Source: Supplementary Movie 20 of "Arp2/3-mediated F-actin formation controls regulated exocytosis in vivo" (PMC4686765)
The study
The authors image secretion of large, mucin-filled granules (normally 3-8 µm across) in salivary glands of third-instar Drosophila larvae, dissected and cultured ex vivo, and test what the actin cytoskeleton and its regulators do in it. Granules fuse with the apical plasma membrane, which faces the gland lumen.

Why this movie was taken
It is part of the RNAi experiments. Arp3, a subunit of the Arp2/3 complex that nucleates branched actin, is knocked down in the gland by in vivo RNAi. The gland expresses Lifeact-Ruby (red), which labels F-actin, both linear and branched. Cargo and membranes are not shown in this movie, so granules can be seen only through any actin signal near them. Single panel, live confocal imaging of a secreting gland; the next supplementary movie gives the full imaging frame of the same recording. The printed clock, apparently h:min:s, runs from 00:00:00 to 00:09:35. Scale bar 5 µm.

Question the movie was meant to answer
When Arp3 is knocked down, does F-actin appear around secretory granules, and if so where, when and how is it distributed over time?

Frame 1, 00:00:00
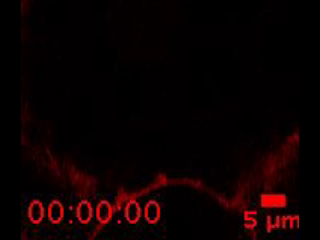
Each cell of the larval salivary gland packs mucin glue into granules several micrometres wide and releases them through its apical membrane into the lumen. In normal glands, a granule that fuses with this membrane acquires an F-actin coat. With myosin II, that coat is thought to stabilise the granule, help squeeze out its viscous cargo and merge its membrane with the surface. Linear filaments, made by formins, and branched filaments, made by Arp2/3, could both contribute. Depleting Arp3 tests what the coat becomes when branched nucleation is reduced; RNAi may leave some complex behind.

At the start, the cell keeps a continuous F-actin cortex: Lifeact marks a thin arc that is probably its apical surface, with the lumen beneath. The broader, fainter bands rising from either end are probably lateral borders with neighbouring cells, cut obliquely. So Arp3 loss has not abolished cortical actin, which linear filaments could largely sustain. Small bright spots on the arc may be apical folds, local actin patches or early fusion sites; one frame cannot separate these. No actin shell outlines a granule. The cytoplasm is dark, but unfused granules normally lack actin and cargo is unlabelled, so it may still be full of them.

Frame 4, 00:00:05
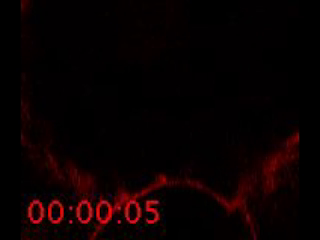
The cell holds its apical cortex nearly steady over these five seconds, and no F-actin shell has formed around a granule. The small Lifeact-rich spots on the arc, near its crest and at the junction end, stay in place, so they are real, locally enriched actin rather than noise. Whether they are folds, patches or early fusion sites is still open. A very faint wisp of Lifeact, just above background, now sits on the cytoplasmic side of the cortex beside the crest, away from the bright spot. It could be the first actin on a fused granule, but one frame this weak cannot establish that.

With the scale bar gone, the cortex can be seen to continue past the far end of the arc, where it meets the oblique lateral band in a Y. This strengthens the reading of a cell–cell junction, with the continuing line probably the neighbour's apical surface around the same lumen. Five seconds without a coat says little about Arp3 loss, since no fusion can be identified here.

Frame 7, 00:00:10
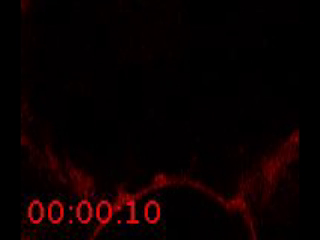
The cell appears to be starting F-actin assembly on a granule. A faint spur of Lifeact, about 5 µm long, now leaves the apical cortex beside the crest and points into the cytoplasm, where a wisp was barely detectable five seconds ago. A thin line growing inward from the apical membrane is what a coat spreading along one side of a fused granule would look like in section. In normal glands, too, actin is recruited to fused granules directionally after the cortex clears and a pore forms (PMC10038153). With only one side marked, a membrane fold or a cortical protrusion is still possible, and the fusion itself is not visible.

The bright crest spot lies about 6 µm from the foot of the spur, so the new actin does not grow out of it; the spot may be an unrelated cortical patch. The cortex between spot and spur is slightly dimmer than at the start, while the flank beyond is not. Local clearing at a fusion site would do this, but the difference is small.

If the spur is an early coat, Arp3 depletion has not prevented actin from starting to assemble.

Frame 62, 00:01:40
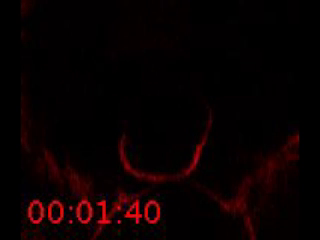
A granule, or several joined together, has probably fused with the apical membrane, and the cell is assembling F-actin on it from the lumen side toward the cytoplasm. The coat formed one side at a time: the spur lengthened alone to about 9 µm by 00:00:55, then Lifeact rounded the base along the old crest and a second arm rose on the opposite side from about 00:01:00. It is now a cup whose arms fade into an uncoated end, and they are still brightening. At about 17 µm across, it is more than twice the usual granule width, so the compartment is swollen or compound. A plain apical infold would open toward the lumen, not into the cell.

The cortex between the crest spot and the foot of the spur dipped by about a third around 00:00:20, and the cortex under the first arm has since lost about two thirds of its signal, more than the lateral border has lost. This fits local clearing of cortical actin at a fusion site. The crest spot has faded into the base.

Arp3 depletion therefore does not prevent coating from starting; formin-made filaments or residual Arp2/3 could supply it. In normal fly glands Arp3 joins only after actin is already on the granule (PMC10038153), which also favours an Arp3-independent start. Whether the missing part reflects reduced branching, incomplete spreading or membrane outside the focal plane is unresolved.

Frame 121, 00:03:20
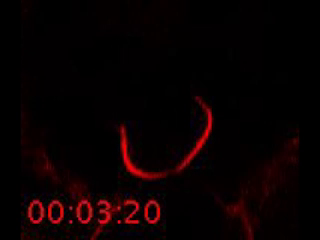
The cell keeps loading F-actin onto the fused compartment but does not close the coat. Lifeact on the cup is now much stronger, while the lateral and apical cortex has dimmed, so actin is building up on this membrane rather than the whole field brightening. The arms lengthened until about 00:02:40 and the longer one now curls inward, as if following a rounded membrane, yet since then both bright tips have held still and the cytoplasmic end stays bare. This favours stalled spreading along the existing arms, which reduced Arp2/3 branching could cause, though a single plane and no control cannot prove it. A first weak trace of Lifeact lies just outside the shorter arm's tip, so membrane beyond it may be starting to gain actin.

The compartment is still about 18 µm wide, so nothing shows it being squeezed empty. Its lumen-facing side has flattened obliquely, perhaps from uneven tension or neighbouring granules. A weak stretch in the base persists and could be a fusion pore or thin actin; without cargo, neither is established. Because cortex away from the cup also dimmed, bleaching or focus may explain part of the clearing I noted earlier.

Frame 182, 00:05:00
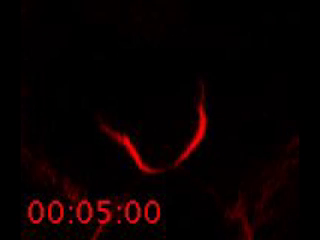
The coated compartment is changing shape instead of closing: its lumen-facing base has narrowed into a V, while its cytoplasmic end has opened wider, from about 15 to 20 µm between the arm tips. Lifeact now extends past both former arm tips. The shorter arm kinks near its old tip and flares outward with weaker actin, gained gradually over the interval. The longer arm kept a stationary tip until about 00:04:45, then lost its inward curl and extended toward the cytoplasm. Spreading therefore paused rather than stopped; it resumes slowly and unevenly, without enclosing the far end.

A plausible reading is that the coated membrane tightens, perhaps by myosin II, while poorly supported membrane yields to internal pressure and balloons, with filaments assembling on the newly stretched surface. That would fit too little branched actin to form an even, load-bearing shell. Fusion with a neighbouring granule, or a tilt through the focal plane, could also produce the flare, since neither membrane nor cargo is visible. The thin stretch in the base persists, so this weak spot is long-lived, but nothing yet shows the compartment emptying.

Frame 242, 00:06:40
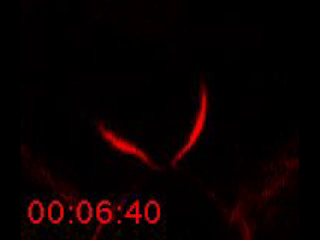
The compartment's coat has split at its lumen-facing base and strengthened along its sides. The thin stretch of Lifeact that once linked the arms broke by degrees, and a gap of 2–3 µm has lasted since about 00:06:10, at the crest of the faint apical cortex. It lies close to the old weak spot, so it now looks more like a fusion pore or neck opening to the lumen. It is wider than the normal maximal pore of about 1.6 µm, however (PMC10501449), and marks missing actin rather than membrane, so local disassembly or pull-apart remains possible.

The weak outer stretches have filled with F-actin and the kinks have smoothed, while the tips have barely advanced. Filaments are therefore thickening on membrane already reached, and probably sharing tension along each arm, which has drawn the lower part into a funnel. The cytoplasmic end stays bare.

Without a closed shell, any myosin II contraction would probably have little to squeeze against. The mouth between the tips stays about 20 µm wide, so there is no sign of emptying. This fits reduced branching, though the single plane still limits that claim.

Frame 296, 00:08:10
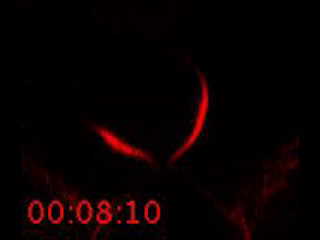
The cell is still spreading F-actin over the compartment, but lopsidedly. From about 00:07:40 the longer arm has sent out a faint but persistent stretch that bends inward around the cytoplasmic end. The other has extended only slightly and still splays outward. The inward curve suggests that the flare is the side of a large rounded compartment, which makes a simple tilt of the membrane less likely. A swollen granule, or one joined to a neighbour, would both fit.

Lifeact thins toward the basal gap while staying strong along the sides, so the coat is dense on its flanks and sparse at both ends. The gap persists at 2–3 µm without clearly widening, as a stable neck might, though lost actin at the base would look the same.

About eight minutes after the first actin appeared, most of the cytoplasmic end remains bare. The lower part stays a narrow funnel and the actin-marked outline has widened slightly, to about 22 µm, rather than shrinking. Filament assembly therefore continues under Arp3 knockdown, while even coverage fails in this plane. Linear filaments or residual Arp2/3 probably sustain it, but ineffective squeezing remains an inference without cargo.

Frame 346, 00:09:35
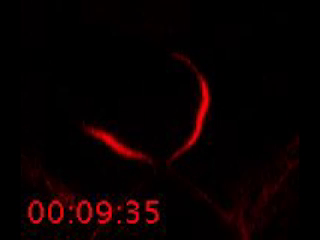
The cell is still adding F-actin to the compartment's existing arms, but the coat remains open. On the longer arm, the faint leading stretch that bends around the cytoplasmic end has strengthened and become a distinct hook, with little further advance of its tip. This again suggests that sparse filaments arrive first and thicken later. The shorter arm has extended modestly outward.

Both arms have become wavier, and the longer one bends more sharply above its neck, so the even tension I inferred at 6:40 now looks doubtful. Patchy contraction or pressure from unlabelled neighbouring granules could dent a coat that lacks a continuous branched mesh.

The basal gap stays near 3 µm. On either side of it the arms' lower ends now turn toward the lumen and meet thin strands of apical cortex, as the two walls of an open neck would, although membrane is not labelled. The outline is about 24 µm across at its widest, over nine minutes after the first actin. In normal glands, pore closure, contraction and content release take about two minutes together (PMC10501449). Here, Arp3 knockdown still permits actin assembly, but coverage stays uneven, plausibly because branching is reduced. Pore state and cargo release remain unseen.

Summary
The salivary gland cell empties mucin granules through its apical membrane, and fused granules normally acquire an F-actin coat. Here, with Arp3 depleted, a faint actin spur leaves the apical cortex by 00:00:10 and grows alone to about 9 µm by 00:00:55. A base along the cortex and a second arm complete an open cup, about 17 µm wide, by 00:01:40. Its Lifeact signal strengthens by 00:03:20 while the bright tips pause; its lumen side forms a V by 00:05:00, and its base is split by a lasting 2–3 µm gap from about 00:06:10. The longer arm then hooks around the cytoplasmic end by 00:09:35, but most of that end stays bare.

The cup is already far larger than a 3–8 µm granule, and the actin-marked outline reaches about 24 µm. It is probably a swollen fused granule, or several merged together. Without membrane or cargo, fusion, filling and emptying are inferred.

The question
Yes, F-actin still appears, on what is probably fused granule membrane, but as an incomplete coat. It begins between 00:00:05 and 00:00:10, on one side, and spreads from the lumen side toward the cytoplasm. It ends dense on the flanks, absent at the base and largely missing from the cytoplasmic end. The outer flank gains actin faintly from about 00:03:10, then strengthens until roughly 00:06:40.

The movie answers the question partly. In the study's control movie, granules close their actin rings within about a minute and shrink within about two. Its WASp knockdown also starts on one side and ends as an irregular clump, so uneven coats recur when this pathway is reduced. Yet in the full-frame view of this same Arp3-depleted gland, a neighbouring granule of about 6 µm forms a closed ring and shrinks over several minutes. The open coat is therefore not universal; residual Arp2/3 or the large size of this compartment could explain the difference.

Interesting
First, the compartment widens at its cytoplasmic end while its lower part narrows to a funnel. Luminal fluid or merging granules could inflate membrane that lacks a branched coat. In the study's Arp3 knockdown with labelled cargo, a fused granule already as dim as the lumen swells from about 7 to 10 µm in under two minutes, which favours fluid entry. I am moderately confident here, because part of the widening is actin reaching membrane not marked before. Membrane and cargo markers plus luminal dextran would separate these.

Second, the rounded apical cortex becomes a peak meeting the arms on both sides of the actin gap. This could be an open neck. The gap is wider than normal pores (about 1.6 µm), and strong Arp2/3 inhibition arrests pores near 0.5 µm while Arp3 knockdown often leaves them unstable (PMC10501449), so the gap need not be the pore itself. A membrane marker, dextran entry and laser cuts to an arm would test it.

Third, the apical cortex beside the cup loses about three quarters of its signal as the arms brighten, then partly recovers. Elsewhere in the full-frame view most borders dim much less, so bleaching alone does not explain it. Local clearing, focus, or diversion of a shared actin pool, as described for competing networks in other cells (PMC6586355), could. Confidence is low. Z-stacks and formin inhibition would help, the latter also testing what builds the arms.

